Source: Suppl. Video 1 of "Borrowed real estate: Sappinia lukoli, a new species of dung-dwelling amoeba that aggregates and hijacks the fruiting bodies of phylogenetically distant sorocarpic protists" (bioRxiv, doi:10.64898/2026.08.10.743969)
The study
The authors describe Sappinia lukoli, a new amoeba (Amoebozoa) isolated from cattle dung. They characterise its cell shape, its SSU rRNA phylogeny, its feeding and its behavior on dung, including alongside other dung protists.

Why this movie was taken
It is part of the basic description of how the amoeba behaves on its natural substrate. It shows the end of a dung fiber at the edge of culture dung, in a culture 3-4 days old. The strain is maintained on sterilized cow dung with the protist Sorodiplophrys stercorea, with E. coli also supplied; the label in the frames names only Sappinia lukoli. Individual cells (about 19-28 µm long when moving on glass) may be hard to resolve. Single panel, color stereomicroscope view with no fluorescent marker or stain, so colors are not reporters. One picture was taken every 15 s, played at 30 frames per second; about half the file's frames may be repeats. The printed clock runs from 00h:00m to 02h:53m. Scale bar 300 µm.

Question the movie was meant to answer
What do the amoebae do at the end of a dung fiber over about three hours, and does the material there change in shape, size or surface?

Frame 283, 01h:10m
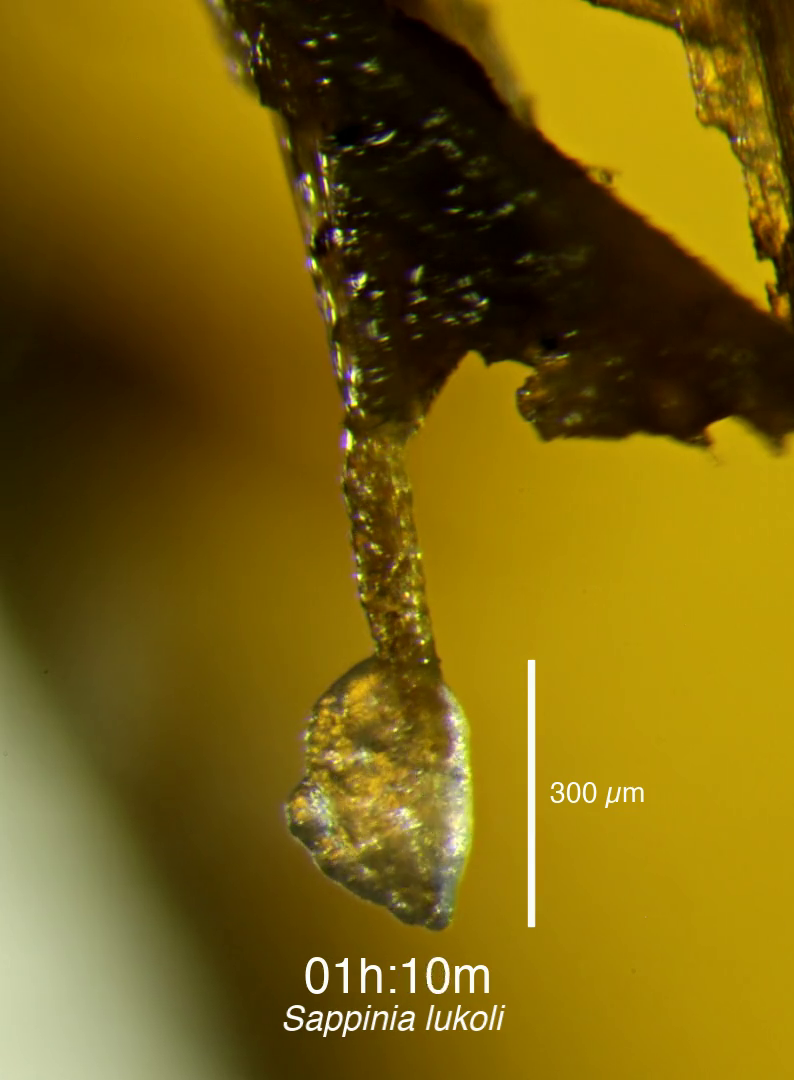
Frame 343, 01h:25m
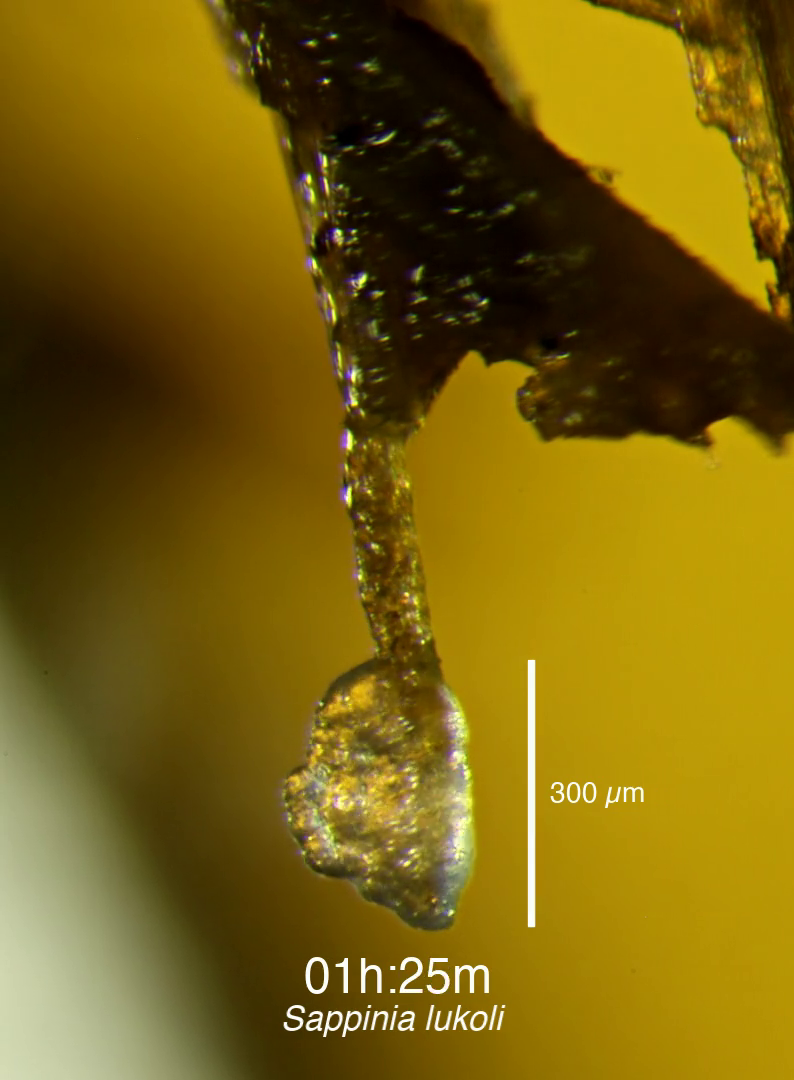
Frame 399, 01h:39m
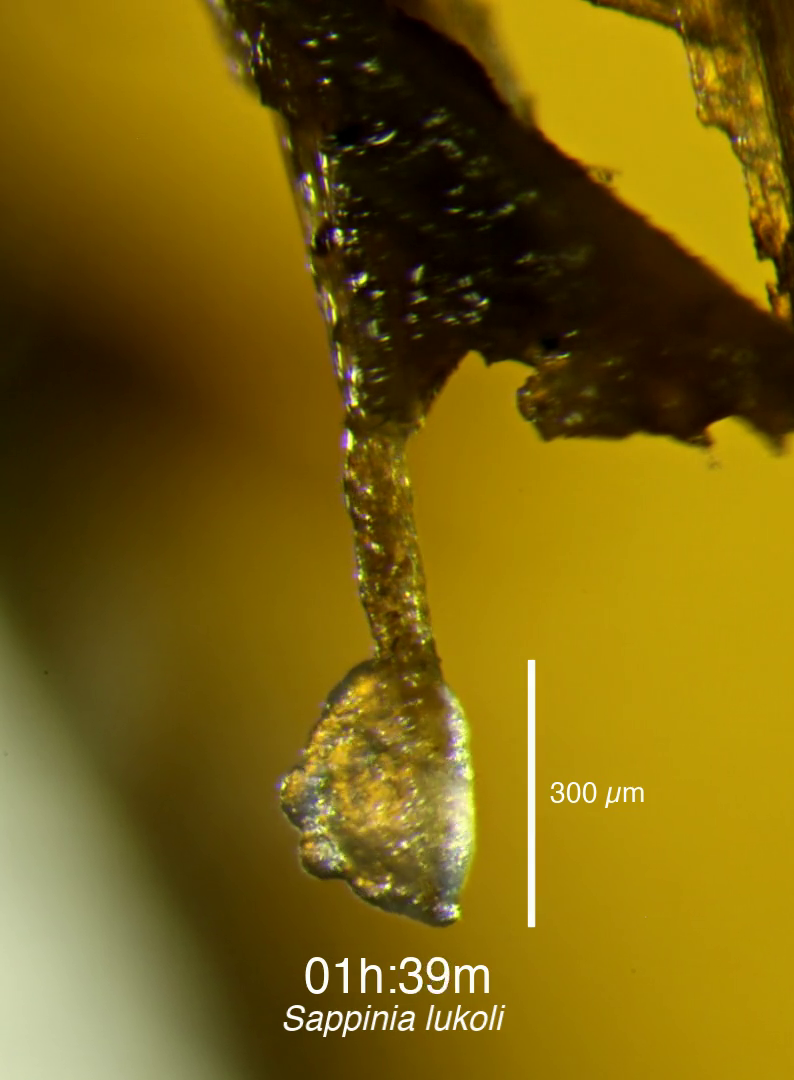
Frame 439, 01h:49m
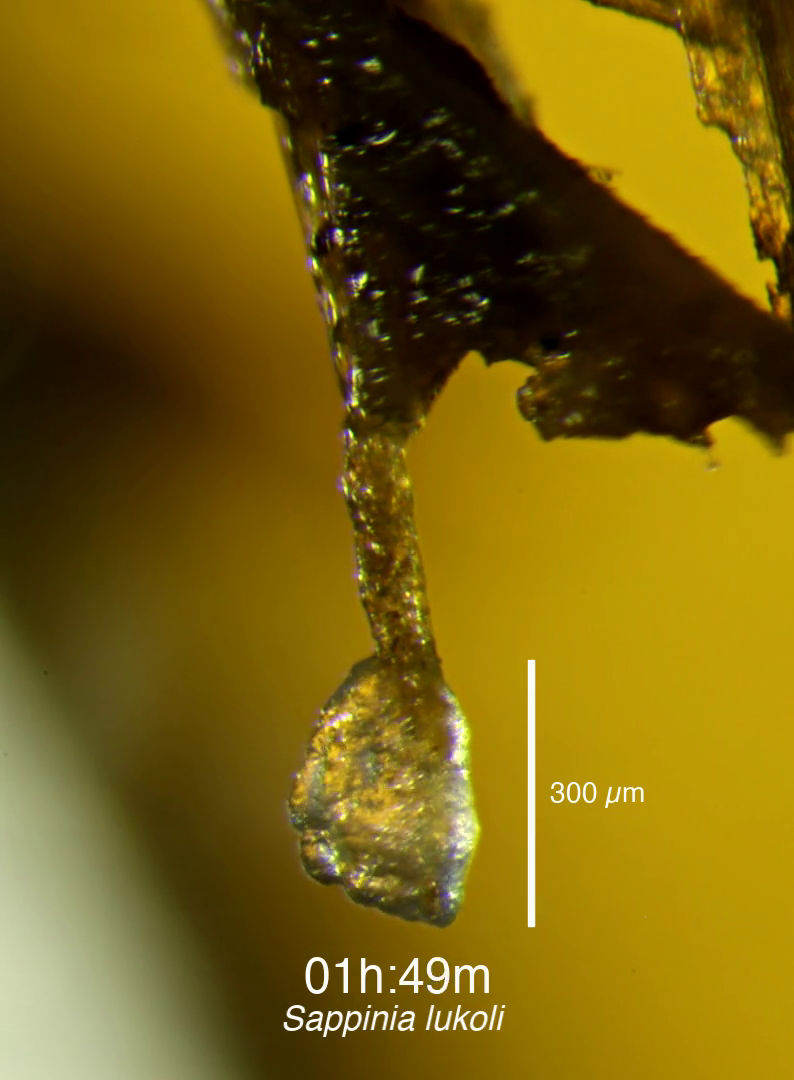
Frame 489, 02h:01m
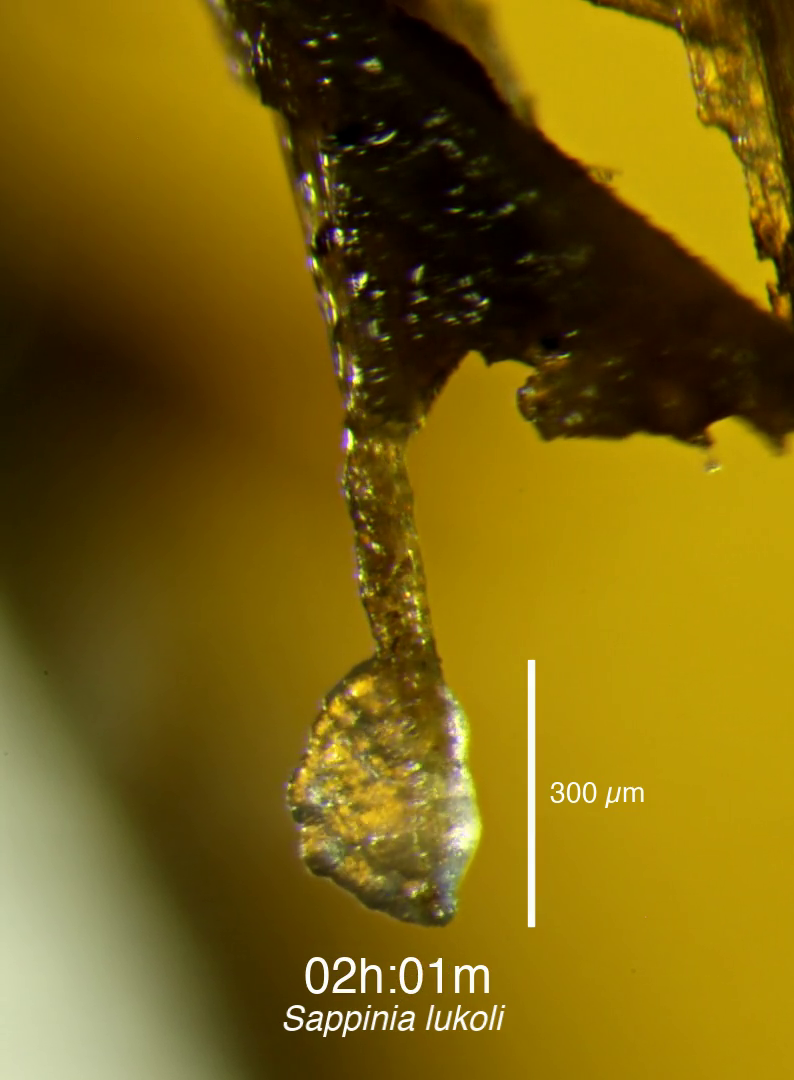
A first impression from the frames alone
Apparent one-way traffic of cell-sized bodies down the fiber into the aggregate. Seen, from my frame-by-frame notes and not recoverable from the sparse contact sheets: seven cell-sized bodies or glints moved toward the mass at about 10-30 µm/min from about 01h:01m. None as clear moved away. The best case is a dark bump about 20 µm long that crept down the free-flank edge from 01h:11m and merged at about 01h:23m. The speeds bracket the nearly 20 µm/min of a crawling S. lukoli cell in the study's feeding movie. Inference: the established aggregate still recruits, by attraction, by trail or moisture following, or because the fiber funnels wanderers and the mass retains them. None was noted in the first hour, so recruitment may also have begun or increased during filming.

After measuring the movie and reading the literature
Cell-sized bodies move towards an amoeba clump
In one three-hour movie of an amoeba clump at the tip of a dung fiber, all seven long, clear trips made by cell-sized bodies along the fiber went towards the clump and none went away, but only one was seen to merge with it and what guides them was not tested.

What is missing comes first. No bare fiber, killed mass, hidden face or blind score is available, and the other movie has no fiber. So cause and retention are untested.

The movie shows a wrinkled mass, present from time zero, at the tip of a narrow dung fiber. After removing a drift of under 4 px I unrolled the fiber into kymographs. Seven long, clear tracks of cell-sized bodies stand out, and 7 of 7 run towards the mass: 69-135 µm at 9.5-32 µm/min. None that long runs away. The first reader's best case is real: a dark-edged body about 20 µm long creeps down the left edge from about 70 to 82 min and disappears at the mass. It is the only one of seven seen to merge; the others fade about 15-80 µm short.

Other measurements are less absolute. Two bodies moved outward by about 42 µm. Counting every detector peak above threshold, the lower fiber gives 21 in and 6 out nearest the mass, 15 and 7 just above, and the upper fiber 10 and 10. The bias is therefore confined to the lower fiber. At slow speeds some strips favor outward motion, and a first detector gave many outward hits.

The dung edge upstream carries seven long inward tracks, two in the first half hour. I followed only inward seeds there, and outward peaks near 100 and 107 min remain unexplained, so I do not claim one-way traffic on the edge. These tracks, and an inward move on the upper fiber at 44 min, do argue against recruitment starting at one hour. On a nearby spur two excursions went both ways; that is too few for a control.

The likeliest reading is single amoebae crawling in. Fiber speeds fit the one crawling cell in the feeding movie, whose one-minute steps are 9-44 µm/min, but four of seven edge tracks are faster, so other organisms or film flow may contribute. Milling on the upper fiber followed by passage down a narrow strip to a sticky end explains the pattern without attraction. The outline of the mass fell about 8% rather than grew.

The paper reports aggregation at fiber tips and leaves cues for finding fruiting bodies open; it gives no direction, speed or count. Fig. 3 shows stills only. The nearest other paper opened, on Fonticula alba, describes cells joining and leaving collectives. What is new is modest: direction and speed for seven bodies on one fiber.

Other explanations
Mechanism, if amoebae: 1) funnel and sticky end without attraction, about 55%: wanderers on the upper fiber move both ways and those that pass down the narrow part tend to carry on. For: no bias on the upper fiber, bias only near the mass. The same gradient could also suit a short-range cue from the mass, about 20%, or a moisture, dryness or trail cue, about 25%. None was tested.
Identity: 2) moving water film or passive carriage, about 15%. For: fast glints, up to 74 µm/min on the dung edge. Against: T2 (28) and T3 (9.5 µm/min) overlap in time on opposite edges, pauses in T3, reversals on spur and upper fiber. 3) Other protists or small animals, about 17%, likeliest for the four fastest edge tracks; S. stercorea is in the culture, but its cells in Video 2 look small and nearly still. 4) Drift, focus, light or repeats, under 3%.
Sampling: 5) outward traffic on the hidden face cannot be excluded. 6) Scoring bias: seeds were not blind; the automatic counts agree in the lower fiber (21:6 and 15:7) but less absolutely than 7:0.

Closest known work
Nearest: the source preprint itself (opened in full), which reports aggregation at fiber tips with this movie but no tracks. Nearest other paper opened: PMC9097593, Fonticula alba (passages): single cells freely join AND leave moving collectives. Same: individual joining of a non-dictyostelid collective. Differs: feeding collective on agar, two-way exchange. Also opened in passages: PMC4184345, Dictyostelium cells that stay out of aggregates, and PMC1790701, D. caveatum inside other aggregates; the passages read show no late one-way arrivals. Abstract only, not opened: PMC7081983 (loners), PMC6478855 (cAMP waves persist after aggregation). Historical Sappinia 'heaps' (cited in the preprint) could not be opened; searches for Sappinia aggregation found nothing relevant. What is left as new: only the measured direction and speed of seven bodies on one fiber towards an existing Sappinia mass.

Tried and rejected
Onset of recruitment at about 1 h: rejected, since inward moves occur at 16.5, 29 and 44 min. Drift, focus, light and repeats: rejected by measurement. First short-line detector: many outward as well as inward hits in the milling upper fiber, so replaced by the longer-line test; its outward hits are reported. Five faint inward streaks: not counted. One-way traffic on the dung edge: withdrawn as a firm claim, since only inward seeds were followed and outward detector peaks remain. The spur as a control: withdrawn, two excursions only and different geometry. Mass growth as proof of arrivals: came out against (outline fell about 8%).

